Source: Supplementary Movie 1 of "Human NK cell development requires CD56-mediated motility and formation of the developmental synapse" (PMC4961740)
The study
The authors place human NK cells of different developmental stages on a layer of EL08.1D2 cells, a mouse stromal cell line that supports NK cell development in culture, and use live confocal imaging and cell tracking to study how the two cell types interact.

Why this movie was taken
It is part of the basic description of NK cell subsets from peripheral blood. It shows the CD56bright subset, purified by FACS and incubated on the stroma for about 4 h before imaging; companion movies show the CD56dim and CD56neg subsets. No blocking antibody or inhibitor is mentioned for it. Single greyscale panel, apparently transmitted light, with no fluorescent colour visible. The black dot or line is a manual tracking overlay for one NK cell, not a cell structure. One frame every 30 s for 30 min; the printed clock appears to be min:s. Scale bar 10 µm, according to the matching figure.

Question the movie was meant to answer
How does a CD56bright NK cell behave on the stromal cells over 30 min, including whether its position, shape and contacts change?

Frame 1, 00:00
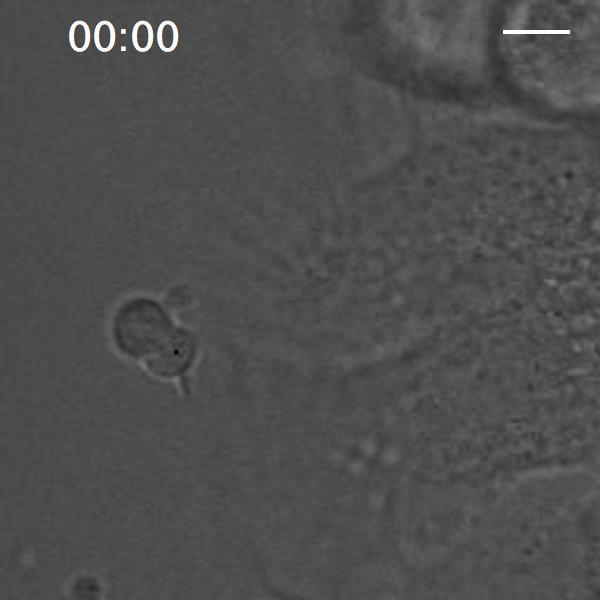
A human CD56bright NK cell is resting on or beside EL08.1D2 stroma, and its shape suggests it is already polarised and adherent after about 4 h of co-culture. In the frame it is roughly 15 µm long, with two lobes joined at a constriction, a thin process a few micrometres long at one end and a faint protrusion on its flank. A migrating lymphocyte typically has an actin-rich front, a nucleus squeezed through the middle and a trailing uropod drawn in by myosin. The process could be such a tail or a tether to the substrate, but one frame cannot show which end leads, and two closely apposed cells remain possible.

The stromal cells are far larger and flatter. One spreads a granular, organelle-rich body that thins into a faint lamella toward the NK cell, while thicker, more raised cells lie at its far border. The NK cell appears to sit near that thin margin, though transmitted light cannot establish membrane contact.

Stroma of this kind supports NK development through adhesion ligands and short-range signals, so contact and crawling probably shape which cues a cell receives. CD56bright cells are generally regarded as less mature than CD56dim cells. The movie tests whether this untreated cell stays put, reshapes or travels across the stroma.

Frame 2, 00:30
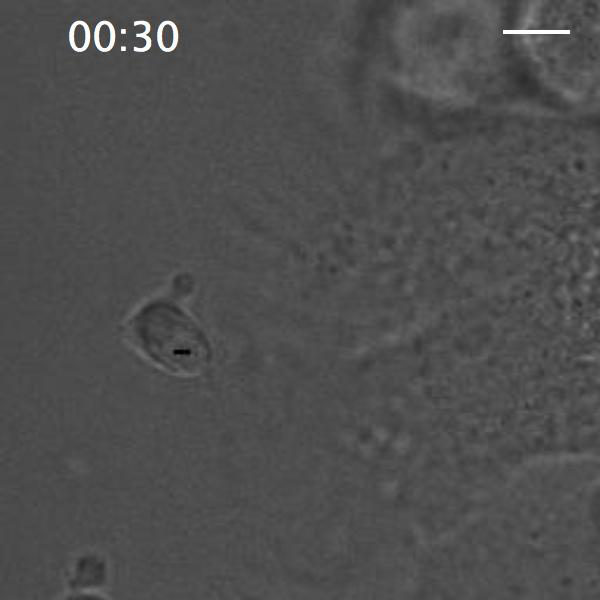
The CD56bright cell is reshaping quickly while travelling little. Within 30 s its two lobes have merged into a smooth oval, roughly 13 µm long, and the waist has gone. This favours one deformable cell over the pair of apposed cells I left open. Relaxation of a cortical actomyosin constriction, or the nucleus clearing a narrow point, could produce this change, though neither is visible.

The thin process at one end is no longer seen, so it has retracted, detached or left the focal plane. The flank protrusion is now a distinct knob on a short neck. It could be a bleb, a uropod-like extension or attached debris.

The track steps a little under 2 µm toward the stroma, while the stromal granules shift about 2.4 µm, mostly along the margin. The step therefore differs from the drift, but it is no larger. Relative to the stroma, the NK cell body moved perhaps 1–2 µm, too little beside this shape change to establish crawling.

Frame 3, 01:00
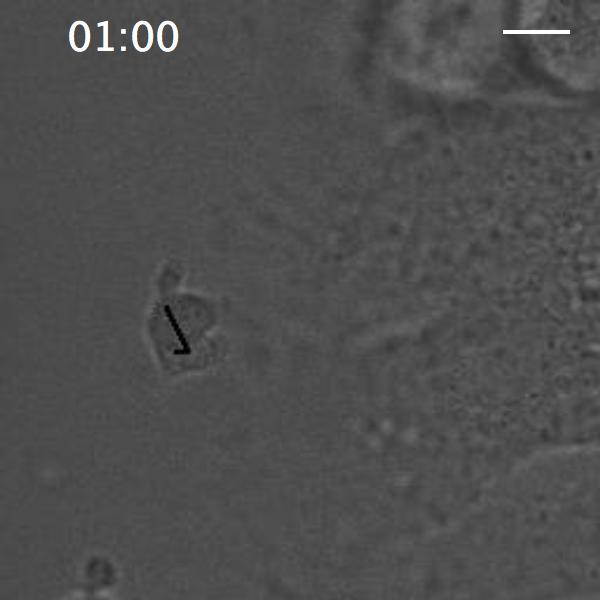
The CD56bright cell has reshaped again without clearly travelling. It has changed from a smooth oval into a broader, angular body about 12 µm across. Its stroma-facing side is now notched, with a faint, ragged edge below the notch. The lower contrast suggests that it has flattened and spread, probably as actin-driven protrusion pushes out part of the margin, although a small focus change could also soften its outline.

The knob has lengthened, its neck is thicker, and it has shifted about 3 µm sideways relative to the stroma while staying joined to the cell. This favours a cell extension over attached debris, but whether it is a uropod is still unclear.

The track jumps about 7–8 µm toward the knob, yet the body's centre moves only about 1–2 µm after allowing for roughly 2 µm of stromal drift. The tracking point has mainly moved to another part of the cell, so its path overstates migration here. The cell remains beside the thin stromal margin, and no new contact can be resolved.

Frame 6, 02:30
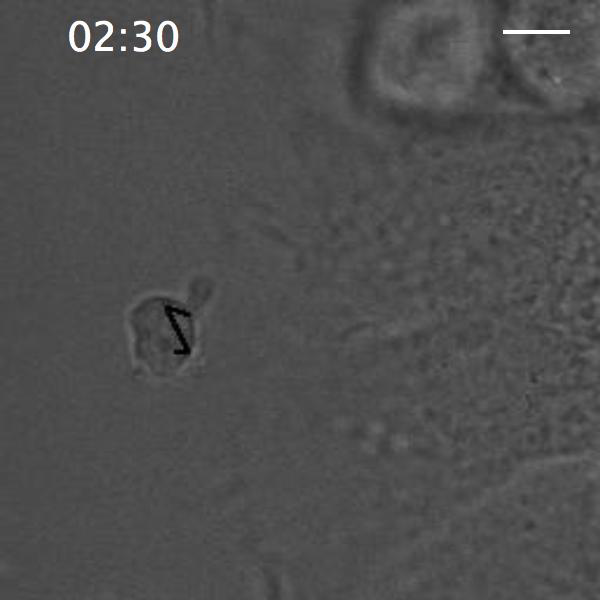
The CD56bright cell keeps remodelling and reorienting while staying almost in place. Within 30 s its knob-bearing extension swings several micrometres around to the stroma-facing side, and the body elongates in line with it. The body then bulges away from the stroma, its long axis turning by roughly a right angle, and rounds up to about 10–12 µm. The notch and ragged edge are gone, so the earlier spreading was transient.

After its initial swing of about 7 µm, the extension draws in by about 3 µm as the body bulges outward, then extends again on the same side. It stays attached throughout, making debris still less likely. Keeping to one side while the body pushes the other way fits a uropod, or an adhesive tether with some give. Shifting sites of actin protrusion and myosin contraction probably drive this.

Allowing for stromal drift, the body moves only about 1–2 µm net. The track stops advancing after 01:30 and misses this remodelling. The extension now points toward the thin stromal margin, but contact is unresolved.

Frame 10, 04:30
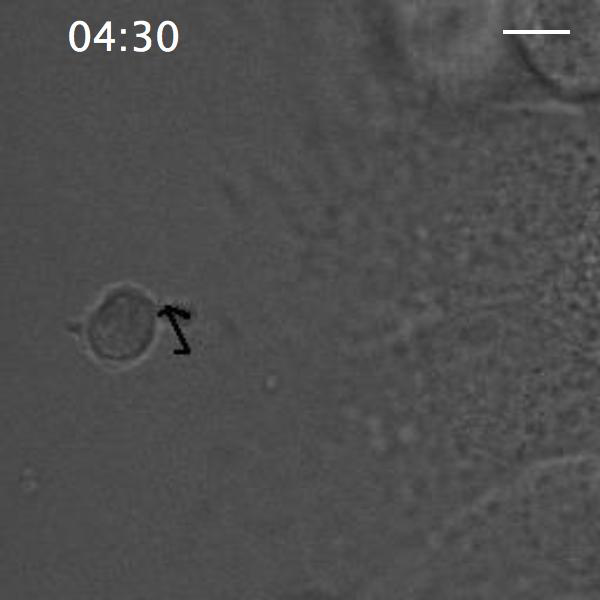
The CD56bright cell now makes its first clear displacement, moving away from the granular stromal body. It first draws out a pointed end on its outer side, then by 03:30 splits that margin into a lobe and a spike. By 04:00 it is bilobed, with a deep outer notch, and by 04:30 it has rounded up to about 11 µm. Its centre travels roughly 6–7 µm relative to the stroma, nearly all in the last minute. Competing actin protrusions probably pulled the body forward, followed by cortical relaxation.

The knobbed extension stays on the stroma-facing side, shortening as the body departs, which strengthens the uropod or tether reading. At 04:30 any remnant is largely hidden by the overlay, so retraction or release cannot be told apart. A short new process now projects from the outer side, possibly a filopodium-like probe.

The track advances only slightly and now lies behind the body, so it underestimates this movement. Any loss of stromal contact remains unresolved.

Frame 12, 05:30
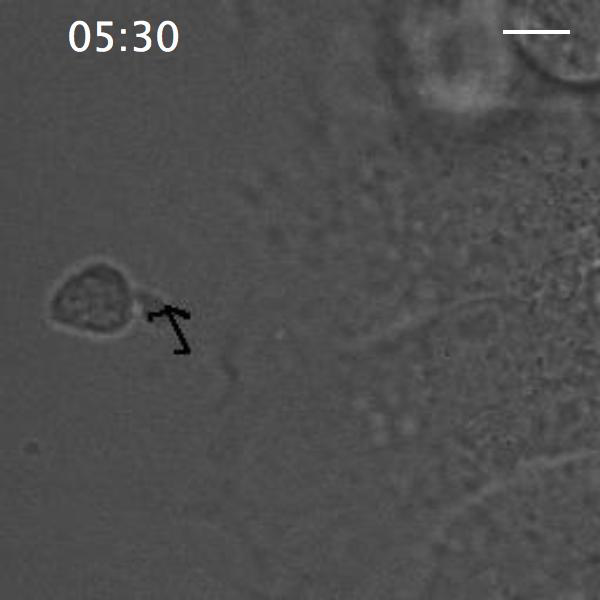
The CD56bright cell continues to crawl away from the granular stromal body, now in something like a stretch-and-contract cycle. By 05:00 it stretches to about 15 µm, looks flatter, and forms a pointed front where the short outer process had been, so that process was probably a probe that widened into a leading edge. By 05:30 the tip has barely advanced further, but the rear has caught up, leaving a blunt, dome-shaped body about 12 µm long. Allowing for stromal drift, its centre moves about 4–5 µm, mostly in the second 30 s. Actin probably pushes out the front, then myosin contraction brings the rear forward.

A thin, tapered extension on a narrow neck is visible again at the rear, facing the stroma. It may be the earlier knob, which would argue against complete release, or a newly drawn-out tail; either fits a uropod or tether. The track's short extension lies near this tail, so it still underestimates the body's movement. Contact with the thin stromal margin remains unresolved.

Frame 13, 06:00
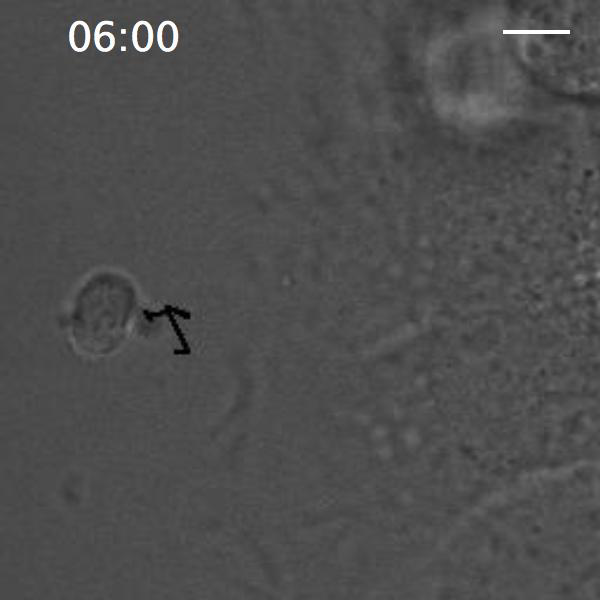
The CD56bright cell has paused its outward crawl, pulling in its front instead of extending the next one. The blunt dome has become an oval, roughly 10 by 13 µm, with its long axis now lying across the earlier direction of travel. Its outer margin has withdrawn about 2 µm relative to the stroma, leaving only a tiny nub that may be a remnant of the leading tip or a new probe. Loss of actin protrusion at the front, with cortical contraction or weakened adhesion, would explain this, though a focus change may exaggerate the softer, paler outline.

The rear edge holds its place on the stroma, so the centre shifts only about 1 µm, through loss of the front; most of the apparent movement is drift along the margin. The rear extension persists beside the track as a blurred knob, so there is no sign of release. A persistent tether could restrain the body, but this pause does not show that it does.

A curved ridge, faint at 05:30, has lengthened to about 12 µm in the thin stromal margin, probably as a ruffle or fold unless focus has merely exposed it. Its nearest point is about 15 µm from the knob, so the cell has already left that visible edge behind.

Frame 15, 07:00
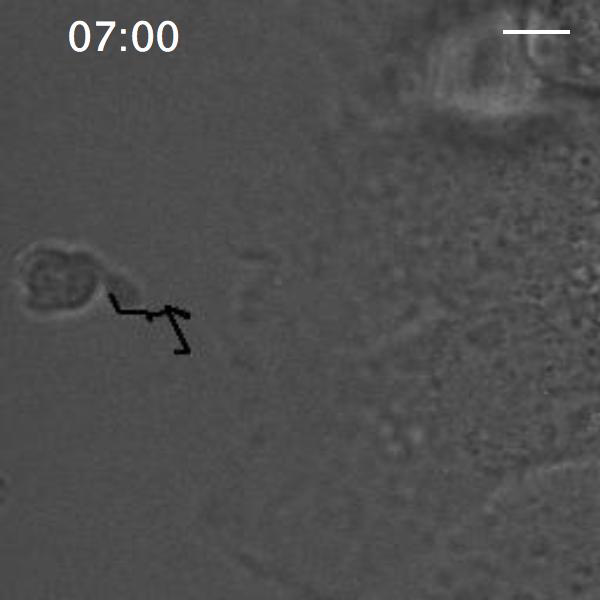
The CD56bright cell resumes crawling after its brief pause and pulls its rear along with it. Allowing for stromal drift, its body travels about 8–9 µm in a minute, split roughly evenly between the two 30 s steps. It still heads away from the granular stromal body, but now at an oblique angle. By 06:30 it has stretched to about 14 µm across its path. By 07:00 it is a compact, angular body about 12 µm long with a faint outer rim, possibly a thin actin-rich lamella, and its long axis again lies nearly along the direction of travel.

The rear extension is clear again, first as a wedge and then as a tapered tail joined by a neck. It shifts several micrometres with the body, then lags as the body advances. This favours a uropod over a fixed tether, though intermittent adhesion remains possible. Myosin contraction probably helps drag it forward. The track now follows the body–tail junction, so it captures this displacement better than before. Contact with the thin stromal margin is still unresolved.

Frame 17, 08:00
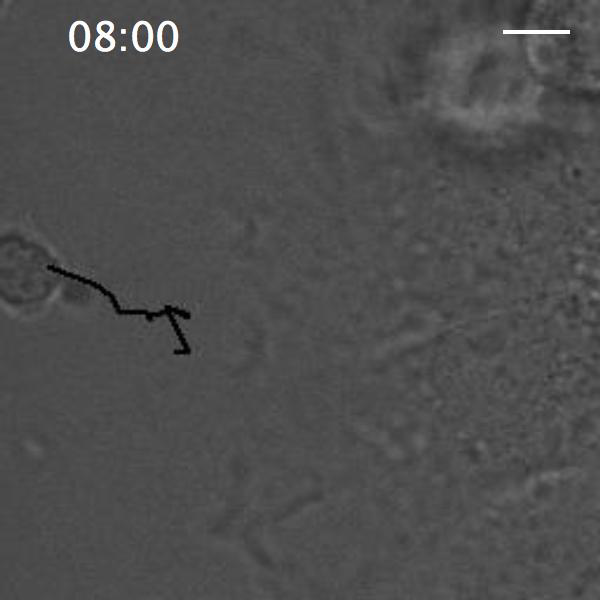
The CD56bright cell keeps crawling away from the granular stromal body, bringing its tail along, so polarity has now persisted well beyond the 06:00 pause. Its front leaves the field, so I can follow only the rear: allowing for stromal drift, this advances about 6 µm in the minute. The tail moves from one shoulder to the other side of the rear by 07:30, then follows as a short wedge. That strengthens the uropod reading, with myosin contraction probably keeping it close to the body. A faint veil beside the body may be a thin lamella.

The track jumps about 7 µm in the last 30 s, from behind the body onto its rear edge, so this step overstates migration.

Faint arcs and a branched ridge change within the thin stromal margin, possibly membrane ruffles or folds, though focus shifts could expose them. They lie over 20 µm behind the NK cell, making contact with that visible margin unlikely, but a thinner unseen sheet remains possible.

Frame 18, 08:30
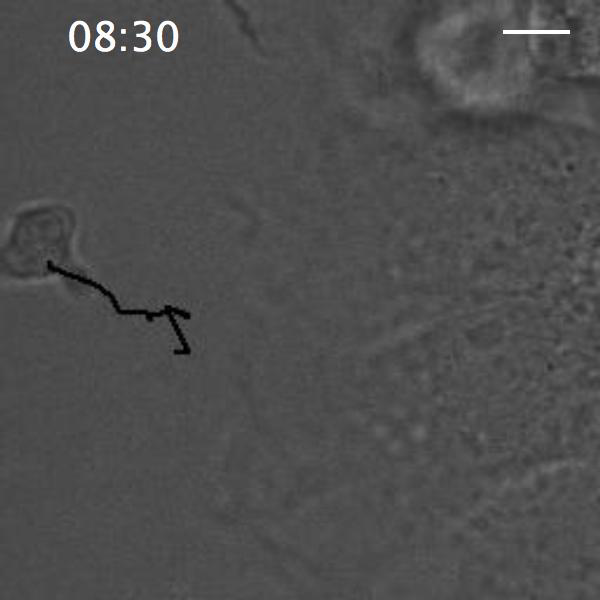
The CD56bright cell has stopped advancing outward and is turning, swinging its body sideways, roughly at right angles to its recent path. What was a rounded rear at the field edge is now an angular, four-sided body. A broad lobe has pushed out along the stromal margin by about 3–4 µm after allowing for roughly 1 µm of drift, and the stroma-facing edge has moved back about 2–3 µm. Actin protrusion has probably switched to this flank, and a double contour there may be a thin lamella around the thicker body.

The tail wedge fades but stays almost fixed relative to the stroma, so the body seems to pivot around it. This revives intermittent adhesion at the uropod, though it does not prove a tether. The track moves less than 1 µm and misses the turn.

The branched ridge in the stromal margin has largely gone within 30 s, which fits a transient ruffle or a focus change better than a stable fold.

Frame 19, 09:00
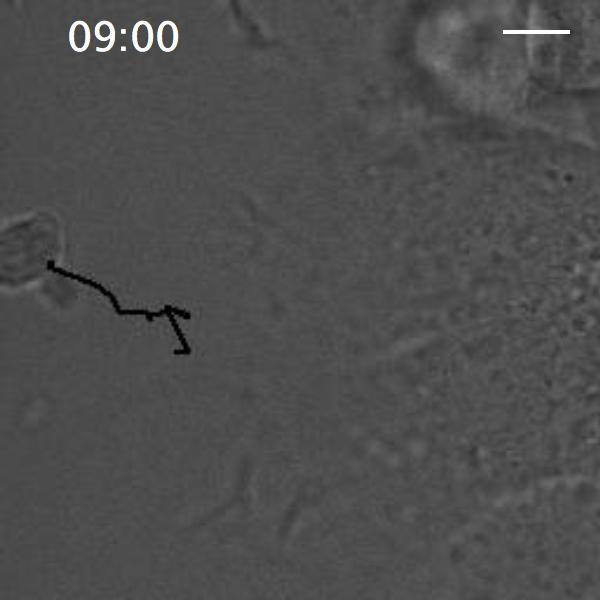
The CD56bright cell has dropped the sideways turn and is edging outward again, so the flank lobe did not become a lasting new front. Allowing for about 2 µm of stromal drift along the margin, that lobe has not clearly advanced. The stroma-facing edge has instead moved about 1.5–2 µm away from the stroma, and the outer flank visible at 08:30 has passed out of the field. Actin protrusion has probably shifted back toward the previous front, which cannot be seen.

The tail is now a distinct stub, shifted roughly 2 µm outward with the body. This again favours a uropod that adheres intermittently over a fixed tether. The track is essentially unchanged and misses this step.

Branched ridges stand out again in the thin stromal margin, roughly 40 µm from the NK cell, and the raised cell at the far border looks less rounded. Stromal remodelling or refocusing could explain both, and neither change can be linked to the NK cell.

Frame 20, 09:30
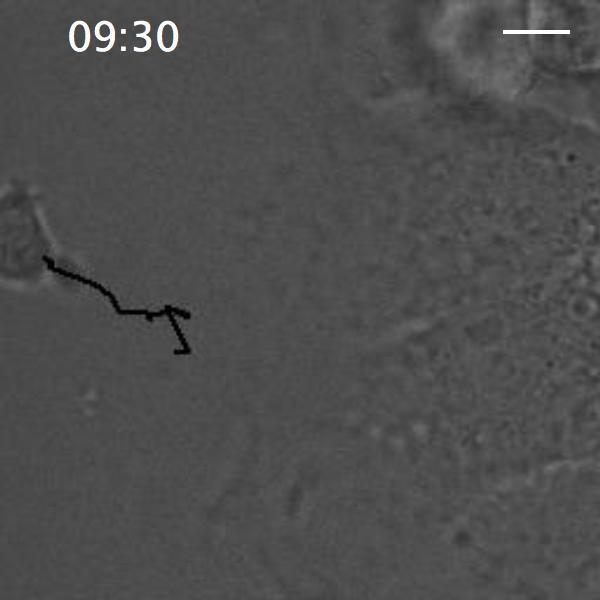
The CD56bright cell is reorganising around its tail, with little clear outward travel. The rounded rear has become a wedge that narrows toward the stroma-facing side. After allowing for nearly 3 µm of stromal drift, one rear shoulder has drawn in by about 3–4 µm and the opposite flank has widened by roughly 2 µm. Myosin contraction at the shoulder and spreading at the flank probably act together, although the front remains out of view.

The tail is now a dark, tapered extension from the wedge's rear corner, partly hidden by the track, whereas at 09:00 it was a stub beneath the flank. It lies within about 2 µm of its previous place on the stroma, so the body has partly swung around it. This again fits intermittent adhesion at a uropod. The track's step of about 1–2 µm is smaller than the drift, so it does not show crawling.

The stromal ridges nearer the NK cell fade while some vesicles sharpen, which favours a focus change over rapid stromal ruffling.

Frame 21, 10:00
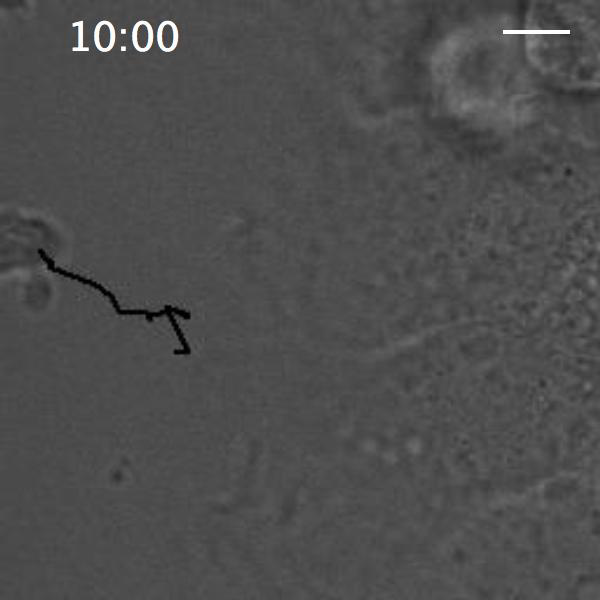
The CD56bright cell is contracting its spread rear and gathering its tail, with no gain in outward travel. The wedge has become a smooth, blunt dome, and its visible width across the recent path has fallen from about 14 to 9 µm. After allowing for nearly 3 µm of stromal drift along the margin, both flanks have drawn in, the recently widened one by about 4 µm, so that spreading was transient. The dome now bulges 1–2 µm farther toward the stroma than the wedge did. Cortical myosin contraction and loss of flank adhesion probably act together, although the front is still out of view.

The tapered tail has given way to a rounded knob about 4 µm across, tucked against this flank and about 4 µm from the tail's earlier place on the stroma. A uropod that has let go, shortened and swung alongside the body fits better than a fixed tether, but the join is too blurred to exclude pinching off.

The track's step of about 1–2 µm misses this remodelling. Stromal vesicles fade as the raised far cell gains contours, again favouring a focus change.

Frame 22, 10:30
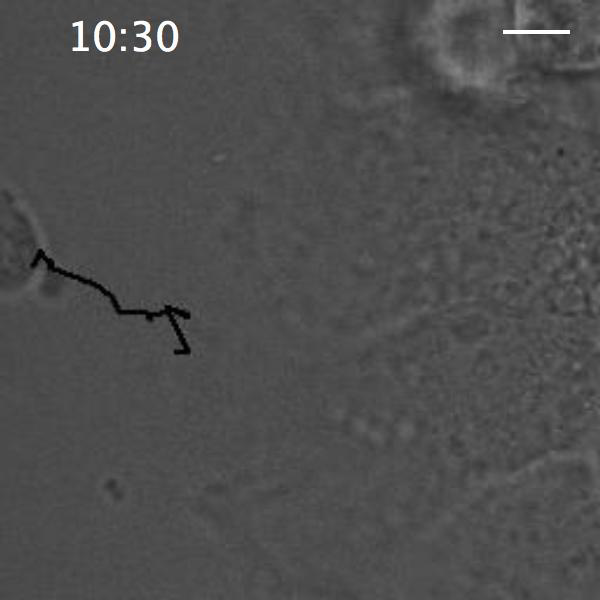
The CD56bright cell has spread again straight after contracting, without making clear progress outward. Its narrow rear dome has opened into a broad, smooth arc, and its visible width across the recent path has grown from about 9 to 15 µm in 30 s. After allowing for about 3 µm of stromal drift along the margin, most of this comes from the flank that held the knob, which advanced roughly 5–6 µm. The rear edge retreated from the stroma by about 2 µm, roughly undoing the bulge of the previous half minute. Cortical relaxation with renewed actin protrusion on that flank would explain this, although rotation of the partly hidden body could also widen the visible outline.

The knob is now a smaller, blurred stub against the rear edge, having moved about 4 µm back toward the stroma. The spreading flank probably displaced it. Its continued apposition makes pinching off less likely and supports a mobile uropod, though the join remains unclear.

The track's step of about 2.5 µm toward the widened flank mainly reflects reshaping, so it does not establish crawling.

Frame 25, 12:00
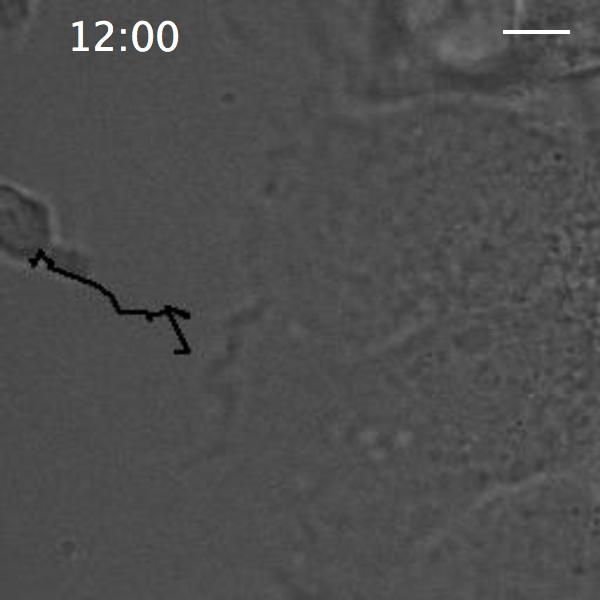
The CD56bright cell is reshaping and turning again, still without outward progress. The broad arc first narrows from about 15 to 11 µm by 11:00, so the spread seen at 10:30 was transient. The body widens partly by 11:30, then becomes compact and angular by 12:00. After allowing for nearly 2 µm of net stromal drift, the flank that had spread has drawn in by roughly 5–6 µm, while one rear shoulder has moved about 2–4 µm back toward the stroma. Flank contraction with a new bias in protrusion would explain this, but rotation of the hidden front could contribute.

The stub has swung around the rear into a wedge-like tail about 5 µm long that is joined to the body, further favouring a mobile uropod over a pinched-off fragment. The track's step of under 1 µm misses the turn.

Branched ridges have emerged in the thin stromal margin, a little over 20 µm from the tail, and a fold has sharpened beside the raised far cell. Membrane ruffling or refocusing could produce both, and contact with the NK cell is not evident.

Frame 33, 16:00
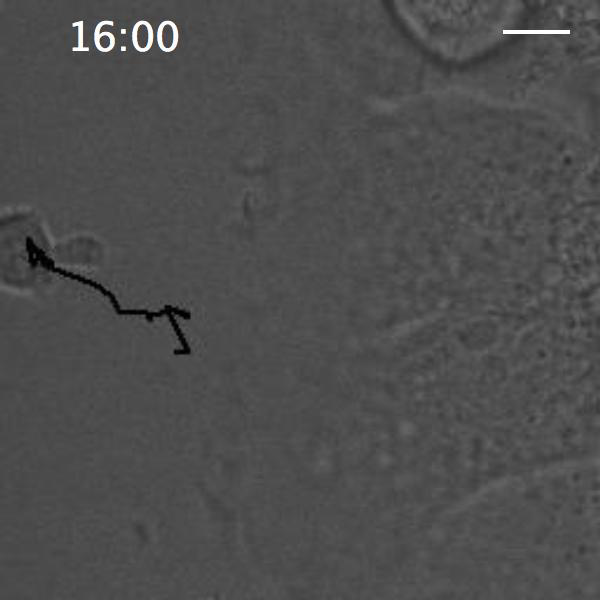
The CD56bright cell repeatedly contracts and re-extends without sustained outward migration. Between 12:30 and 13:30 its body shifts about 4–5 µm along the stromal margin after allowing for drift. It edges outward by 14:30, stretches along its tail at 15:00 as it swings back, has returned about 4–5 µm by 15:30, and moves outward again by 16:00. At 15:30 almost the whole cell is visible, roughly 10–11 µm across and egg-shaped, tapering to a short point on the tail side with no clear leading lamella. It was probably contracted and weakly polarised then. Unstable actin protrusion against myosin-driven contraction would explain this switching.

The rear knob becomes a necked sausage at 14:30, swings about 7 µm along the margin at 15:00, fades to a faint wisp at 15:30, and is a broad lobe about 7–8 µm long at 16:00. This supports a mobile uropod. The track now marks the body, but its confined loop misses the shift along the margin.

A curved ridge lasts about 2 min in the stromal margin, favouring a real fold or ruffle, though roughly 30 µm from the NK cell. The raised far cell gains a rounded, sharper border, through retraction or refocusing.

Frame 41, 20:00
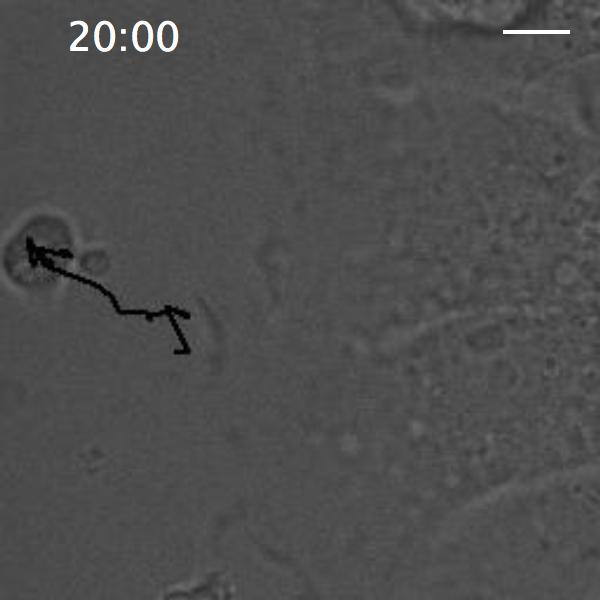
The CD56bright cell is still remodelling in place, and its net shift over these 4 min is a small return toward the stroma. It comes into view as an oval by 17:00, becomes a two-lobed, ragged-edged body at 17:30, smooths again by 18:00, then stretches at 18:30 with a short outer spike and its tail in line. That polarity collapses: a waist divides it by 19:30, and by 20:00 it is compact, about 10–11 µm long. Brief actin protrusions overtaken by cortical contraction probably drive these reversals.

After allowing for 1–2 µm of drift, the body's rear has moved about 2–3 µm back. The tail has shortened to a necked knob about 4 µm across. It ends within about 2 µm of its place at 16:00, but it swings roughly 5 µm on the stroma when the cell stretches at 18:30 and returns by 19:30. A uropod carried with the body fits this better than a lasting anchor, though brief adhesion remains possible.

A wavy ridge runs along the thin stromal margin around 17:30–18:00, possibly a ruffling edge. A fainter arc later lies about 15 µm from the knob, so contact remains unproven. The raised far cell's border withdraws about 5 µm, through retraction or refocusing.

